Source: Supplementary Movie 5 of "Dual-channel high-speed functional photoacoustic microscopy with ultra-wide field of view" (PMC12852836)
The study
The authors build a photoacoustic microscope in which one spinning hexagonal mirror steers two laser beams at once, widening the imaged area to about 22.5 × 24 mm with about 15 s per full image. They test it on mouse ears, zebrafish larvae and whole glassfrogs.

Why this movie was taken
It follows a whole glassfrog (Hyalinobatrachium fleischmanni) after exercise until it sleeps again. The frog was made to jump for 5–10 min, moved to a Petri dish and imaged immediately. No dye is used: pulses at 532 and 558 nm excite the tissue, and the sound produced by light absorption, mainly by haemoglobin, is detected. Left panel: blood perfusion, in grey (brighter = stronger signal). Right panel: oxygen saturation of the same view, in colours from green to orange-red; no colour key is printed, but redder probably means more oxygenated. The printed clock runs from 0 to 735 sec. No scale bar is visible.

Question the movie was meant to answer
Do blood perfusion and oxygen saturation change over time after exercise, and where in the body?

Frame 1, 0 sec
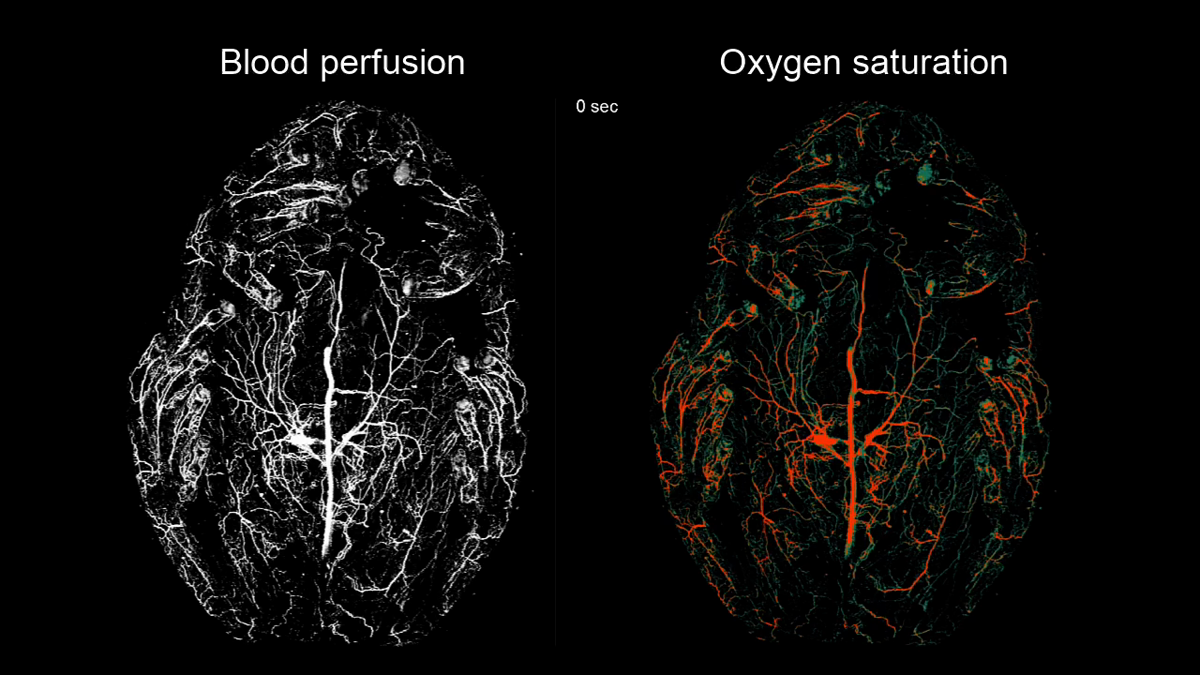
The system is a glassfrog's circulation, in which the heart sends haemoglobin-filled red cells through the trunk, limbs and skin, and both lungs and moist skin can load oxygen. Other work shows that sleeping glassfrogs pack most of their red cells, close to 90%, into the liver, which makes the body more transparent, and return them to circulation when active. Jumping should also raise muscle oxygen demand and skeletal-muscle blood flow. The experiment now asks how vessel filling and oxygenation change as the frog settles back to sleep.

At 0 sec, just after exercise, the red cells are widely distributed: the thick midline trunk vessel, the branching trees on either side, the folded limbs and the digits ending in rounded pads all carry signal. The midline vessel is probably the ventral abdominal vein, if this is the belly view the tucked digits suggest. The trunk vessels and many larger limb vessels read mostly redder, whereas many fine vessels and digit pads read greener, probably less oxygenated, although weak signal makes saturation less certain there. The frog therefore starts in a well-filled, active-like state. The perfusion signal mainly reports haemoglobin content, so one frame cannot show flow speed or whether redistribution has begun.

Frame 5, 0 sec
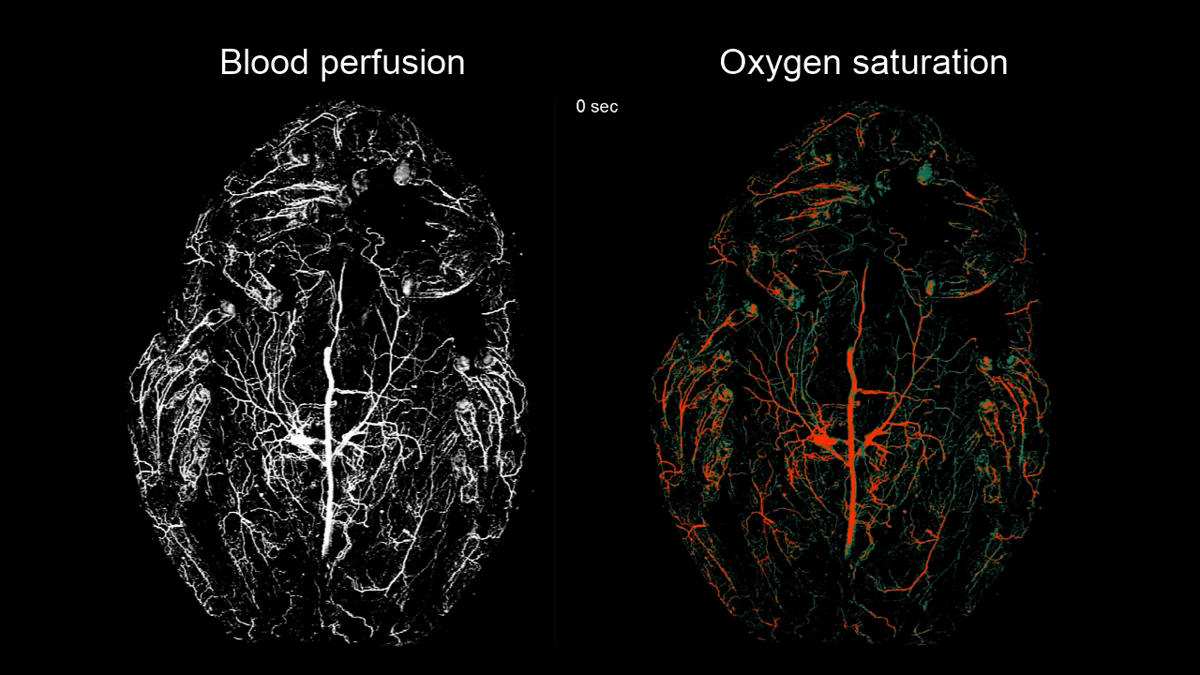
The frog's circulation shows no change here: the clock still reads 0 sec, and the midline vessel, its side branches, the limbs and the digit pads keep the same filling and the same saturation pattern. This is most likely the same scan held on screen, so it adds no evidence that the post-exercise state is stable, and this distribution remains the single baseline for what follows.

Because one full image takes about 15 s, different parts of the body are recorded at different points in many heartbeats. The series can therefore follow slow shifts of red cells between vessels and the liver, or slow changes in oxygen loading and use, but not the pulse itself.

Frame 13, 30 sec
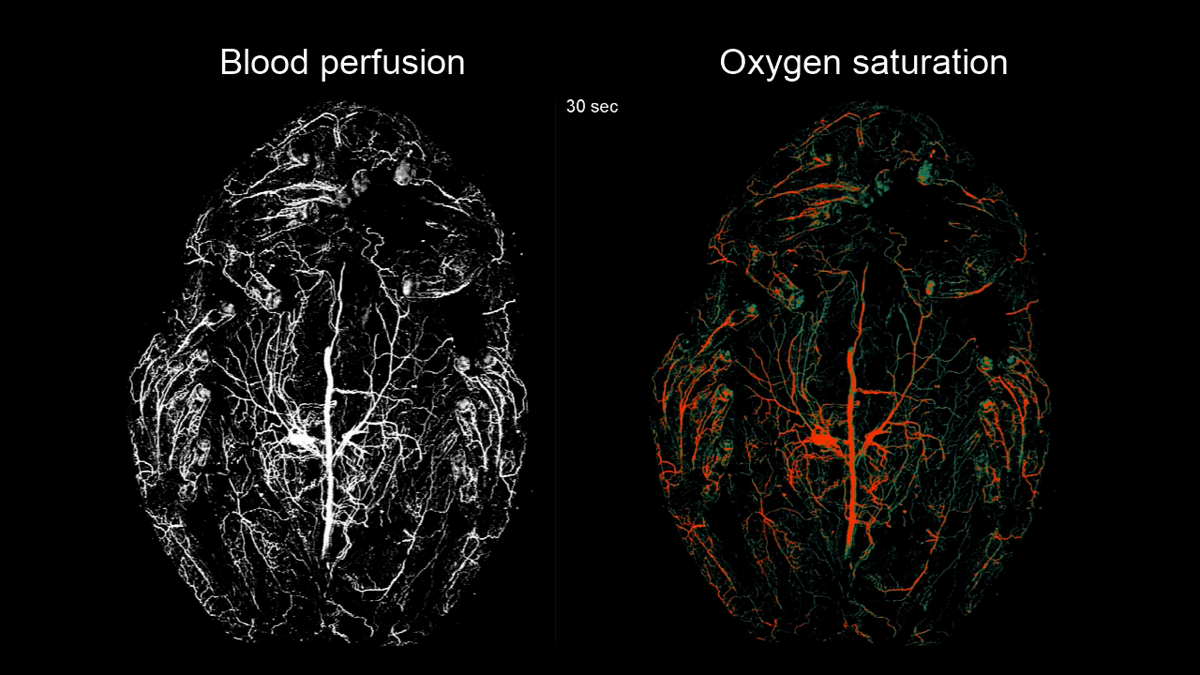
The frog's circulation stays in its well-filled, post-exercise state through the first 30 seconds, with no sign yet that red cells are leaving the vessels. The midline trunk vessel, its side branches and the main limb vessels still carry strong haemoglobin signal and still read well oxygenated. At 15 sec the midline vessel and part of the fine belly plexus dim by a tenth or more, while the head and one forelimb brighten, the forelimb by about a quarter; by 30 sec all are back near their starting level. The whole body, feet and trunk alike, is also displaced by the same small amount in that one scan. Breathing or local vessel tone would not move every part equally, so a difference between successive scans is the likeliest cause.

So stopping the jumps does not by itself empty the vessels within half a minute, as far as this signal can show. Storage in the liver probably depends on a slower settling toward sleep. If the midline vessel is the ventral abdominal vein, it normally carries blood from the hindlimbs and body wall to the liver. Its oxygen-rich reading would then suggest returning blood that still holds much oxygen, perhaps partly loaded through the skin, though the missing colour key leaves this uncertain.

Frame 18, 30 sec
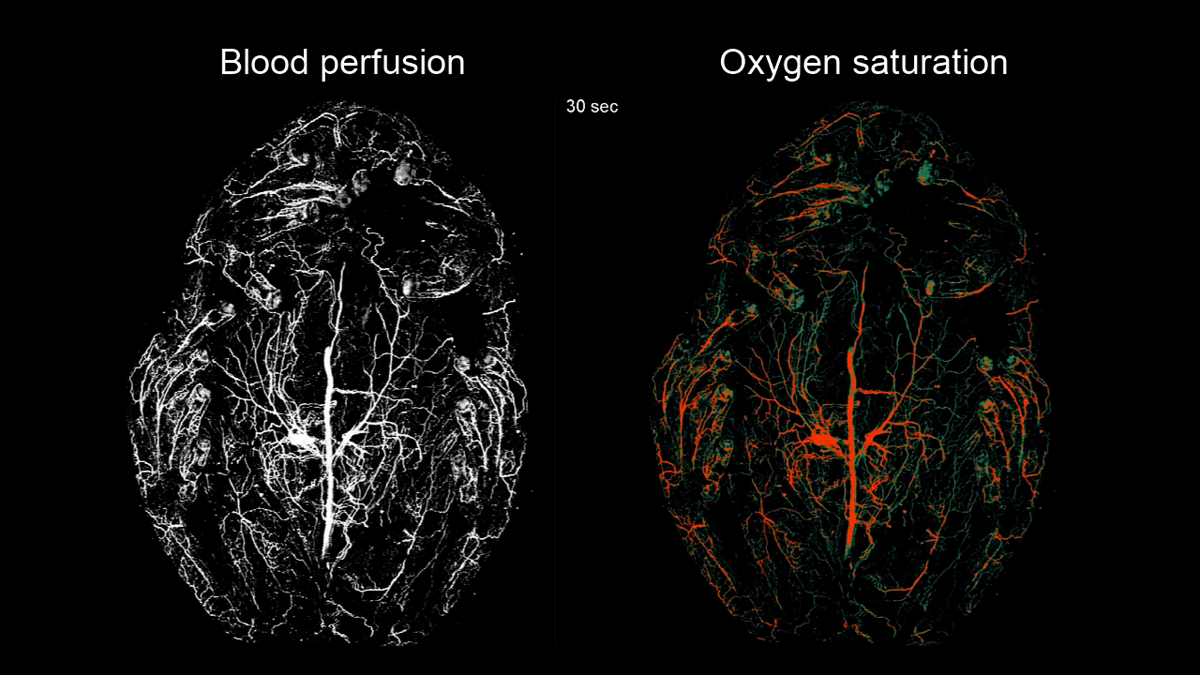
The glassfrog's circulation shows no change here. The clock stays at 30 sec, and the midline vessel, its side branches, the limb vessels and the digit pads keep the same filling and saturation pattern, so this is most likely one scan held on screen. It adds no evidence that the circulation is stable, and no evidence that red cells have started moving into storage.

If red cells do move into the liver, the loss from trunk and limb vessels may be easier to see than the gain in the liver. In glassfrogs, other work describes a reflective, guanine-crystal-bearing membrane around the liver that helps hide the packed cells from light. That coating could also limit how much of these visible-wavelength pulses reaches them, though this is a guess for this setup. A dim liver region would therefore not rule out storage. Fading across many vessels over several scans would be stronger evidence.

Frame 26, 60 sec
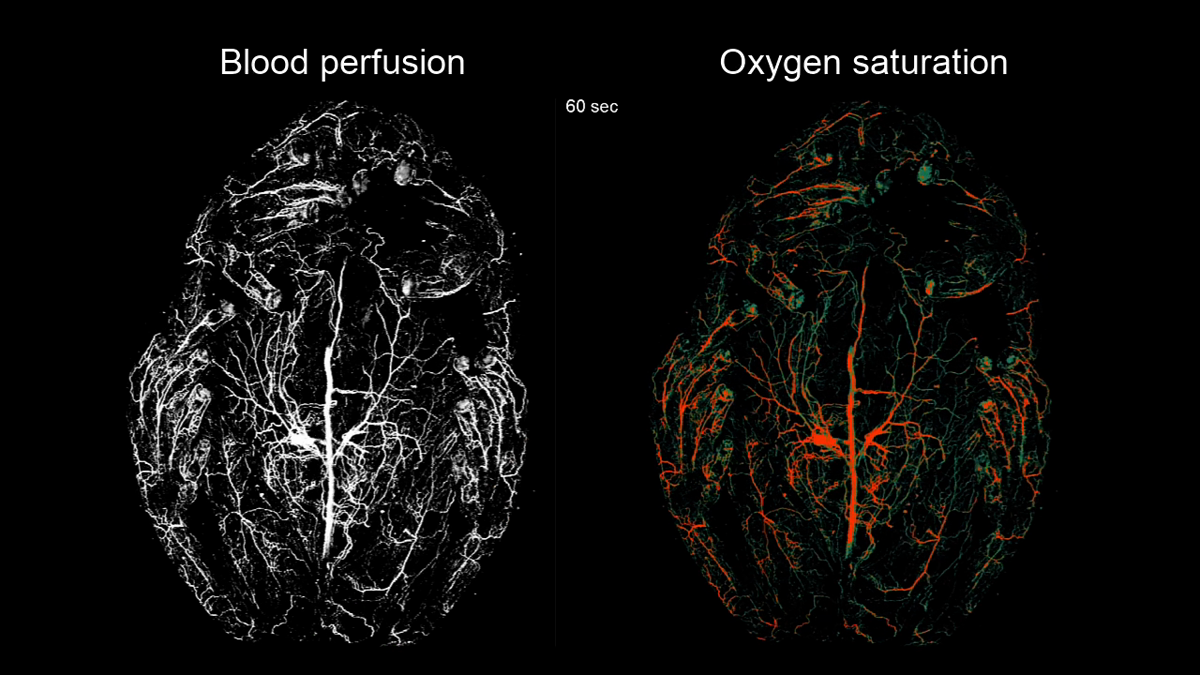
One minute after jumping stopped, the glassfrog still keeps its red cells in circulation. The midline vessel, its paired side branches and the main limb vessels hold their haemoglobin signal and still read as relatively oxygenated, so there is no sustained shift toward storage.

The fine vessels around the trunk branch point thin at 45 sec and return by 60 sec. The midline vessel dims with them by about a tenth, while the head and one forelimb brighten, exactly as at 15 sec, and the whole body is again displaced by the same small amount. Both the dips and the displacement fall on alternate scans, so the two kinds of scan probably sample the body slightly differently. The plexus therefore need not have lost any red cells, either to the liver or by narrowing of its arteries. A fairer test of filling compares 60 sec with 0 and 30 sec, and these scans agree closely.

Recovery may itself delay storage: in other amphibians, lactate from hard exercise clears slowly, and restoring muscle energy stores needs oxygen. This frog's muscles probably still need circulating red cells, although this signal does not measure their oxygen use.

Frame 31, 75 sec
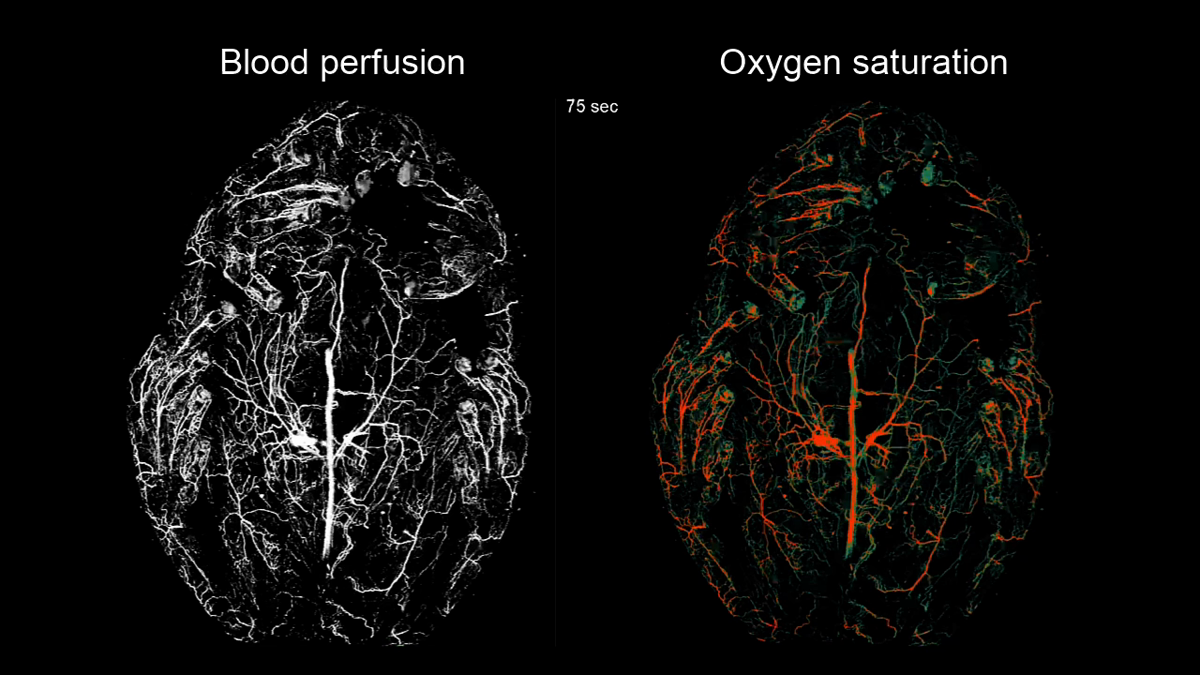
The glassfrog's circulation keeps its post-exercise filling at 75 sec. The fine vessels around and tailward of the trunk branch point thin again, and the midline vessel dims by about a tenth, but the head and one forelimb brighten at the same time. This is the third such change, at 15, 45 and now 75 sec, each with the same small displacement of the whole body, so it follows the alternation of scans more closely than any event in the vessels. Compared with 45 sec, the matching scan, the plexus, midline and limbs are nearly unchanged. Red-cell storage in the liver should instead lower the signal in every scan and keep it low.

A small real movement may be added here: the midline vessel also shifts slightly sideways, and short crosswise streaks appear beside it, as if tissue moved during the scan. Breathing could do that, but it is not needed to explain the dip, which occurred without streaks in the earlier matching scans.

The large vessels still read well oxygenated. Many remaining fine vessels near the branch point read less oxygenated, but their weaker signal in this kind of scan makes true oxygen loss uncertain.

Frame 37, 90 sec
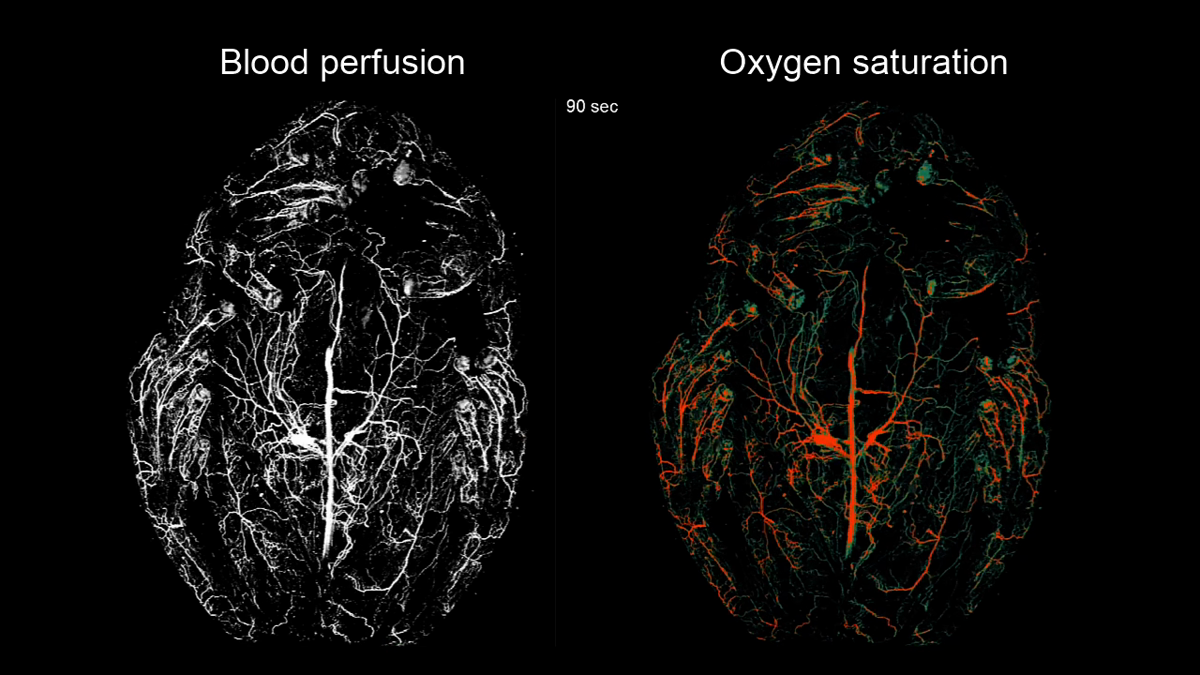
The glassfrog's vessels carry the same haemoglobin signal at 90 sec as in the earlier matching scans at 30 and 60 sec, so neither storage nor refilling is under way. The fine vessels around and tailward of the trunk branch point look fuller than at 75 sec, and the forelimb digits near the head look thinner. That opposite pairing has now reversed at every scan since 0 sec, together with the displacement of the whole body, so it probably reflects how alternate scans sample the animal and not blood moving between belly and forelimb.

Several plexus vessels also read more oxygenated as their signal strengthens. Fresh arterial blood could do this, but saturation and signal rising together in one kind of scan fits a reading biased by weak signal.

The crosswise streak beside the upper midline vessel is gone, as expected if a brief body movement caused it. Real changes in this frog should be judged between scans of the same kind, 30 sec apart; by that test, filling is steady.

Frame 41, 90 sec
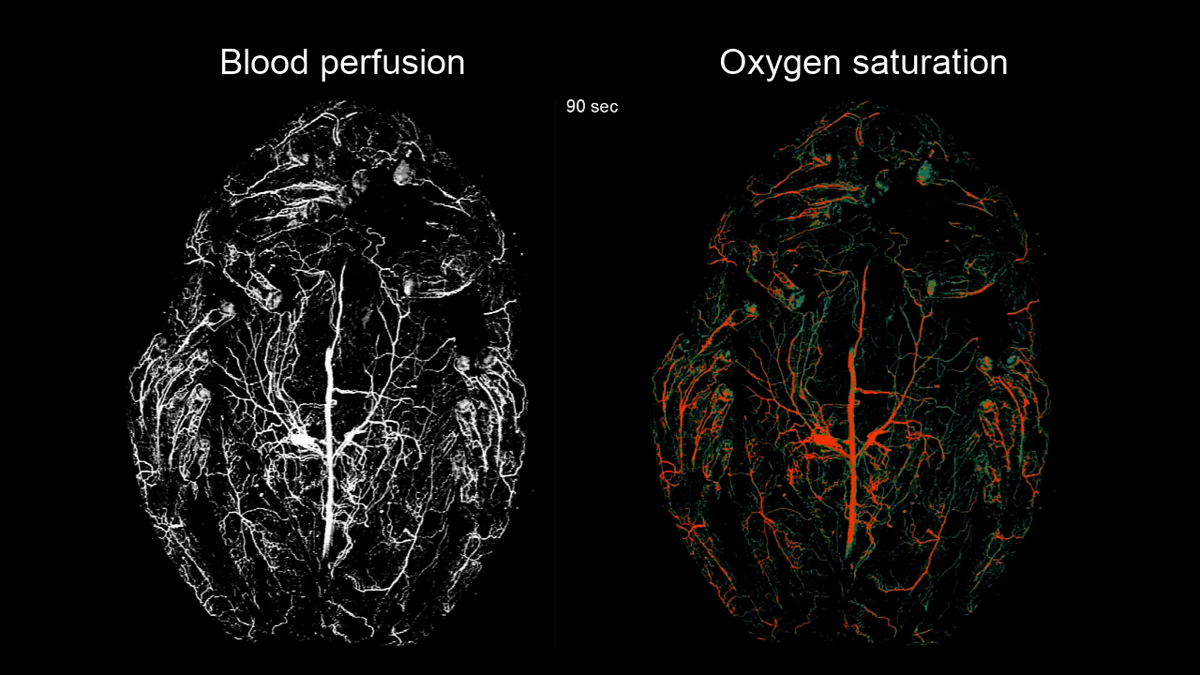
The glassfrog's circulation shows no change here. The clock stays at 90 sec, and the midline vessel, the fuller plexus around the trunk branch point, and the thinner forelimb digit vessels keep the same filling and saturation, so this is most likely one scan held on screen.

The belly plexus has been dimmer at 15, 45 and 75 sec and fuller at 0, 30, 60 and 90 sec, with the forelimb doing the opposite. Frogs generally ventilate with throat pumping and intermittent lung breaths, and faster movements sampled every 15 s could mimic such a rhythm, but breathing would have to keep step with the microscope at every scan and move the feet as much as the trunk. A back-and-forth scan that samples each direction slightly differently is simpler. It need not involve any change in small-artery tone or any red-cell storage, which should leave many vessels dim in both kinds of scan.

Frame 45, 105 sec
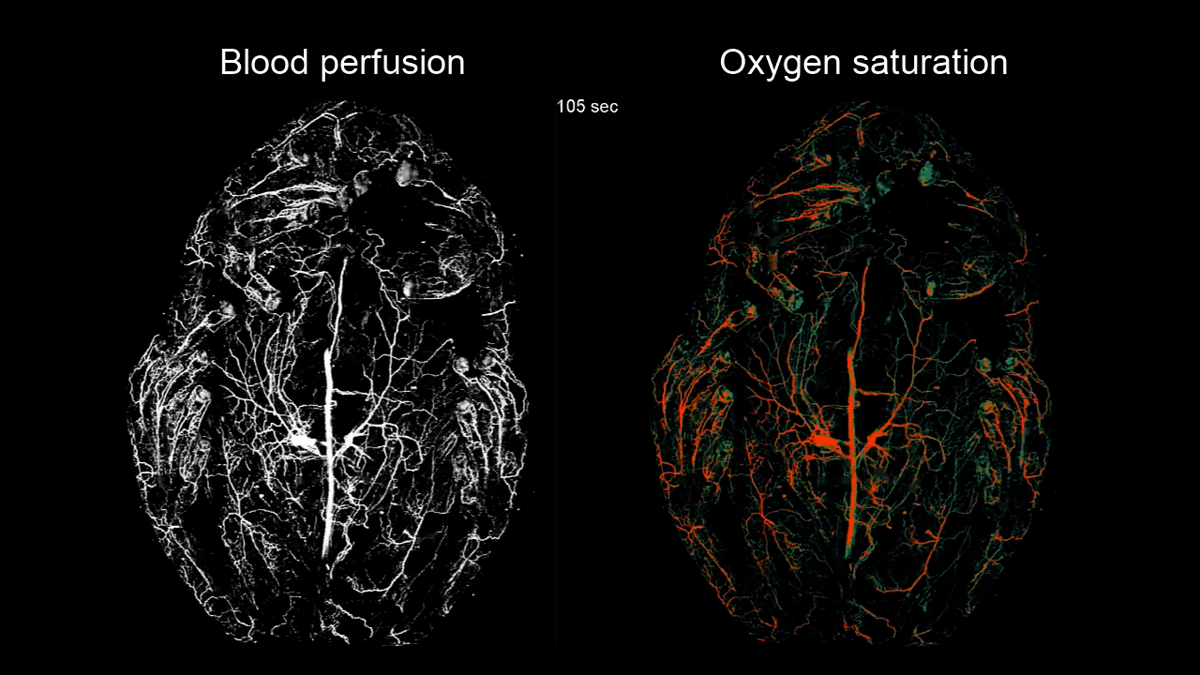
The glassfrog keeps its vessels filled at 105 sec. The midline vessel, its thick paired branches and the main limb vessels hold their haemoglobin signal and still read well oxygenated, so 105 sec of rest has not produced the broad, lasting fading expected if red cells were packing into the liver.

The fine plexus around and tailward of the trunk branch point thins for a fourth time, after 15, 45 and 75 sec, while forelimb digits near the head show more clearly again. The plexus now has about the same signal as in those three matching scans, and the forelimb is bright in all of them. Neither region is progressively losing or gaining blood.

A dip on every second scan is too regular for slow changes in small-artery tone, and with the whole body displaced equally each time, alternating scan direction explains it better than breathing. The lower oxygen reading in the thinned plexus is again not clear evidence of lower oxygenation.

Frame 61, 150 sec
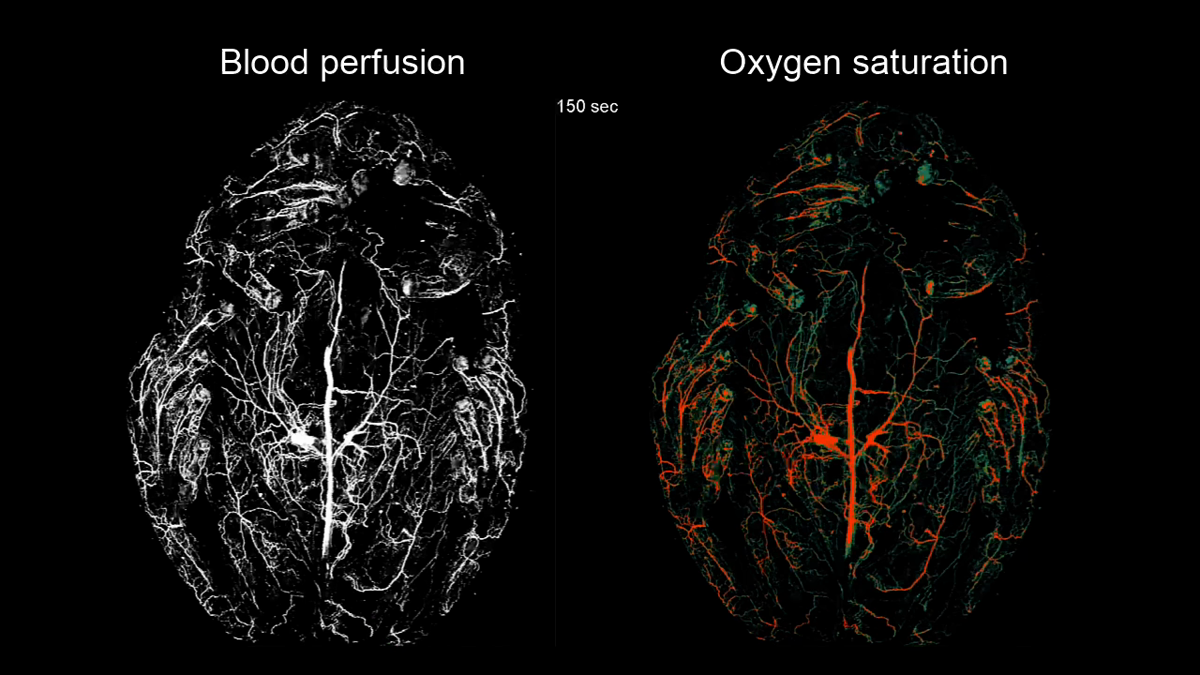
The glassfrog still keeps its red cells in circulation at 150 sec. The midline vessel, its thick branches and the main limb vessels hold their haemoglobin signal and still read well oxygenated, so there is no broad, lasting loss to storage.

The fine plexus around and tailward of the trunk branch point looks fuller than at 105 sec, but it dimmed again at 135 sec, and the forelimb brightened then, so the alternation between successive scans continues unbroken. Between matching scans at 90 and 150 sec, the plexus, the forelimbs and the midline vessel differ by only about 5% or less. The thinner forelimb digit vessels now are therefore not a blood shift toward the belly.

The faint patch beside the upper midline vessel is present throughout, slightly stronger in the same scans that favour the belly, and it has not grown. It may be deeper blood-filled tissue, but it gives no sign of red cells building up there.

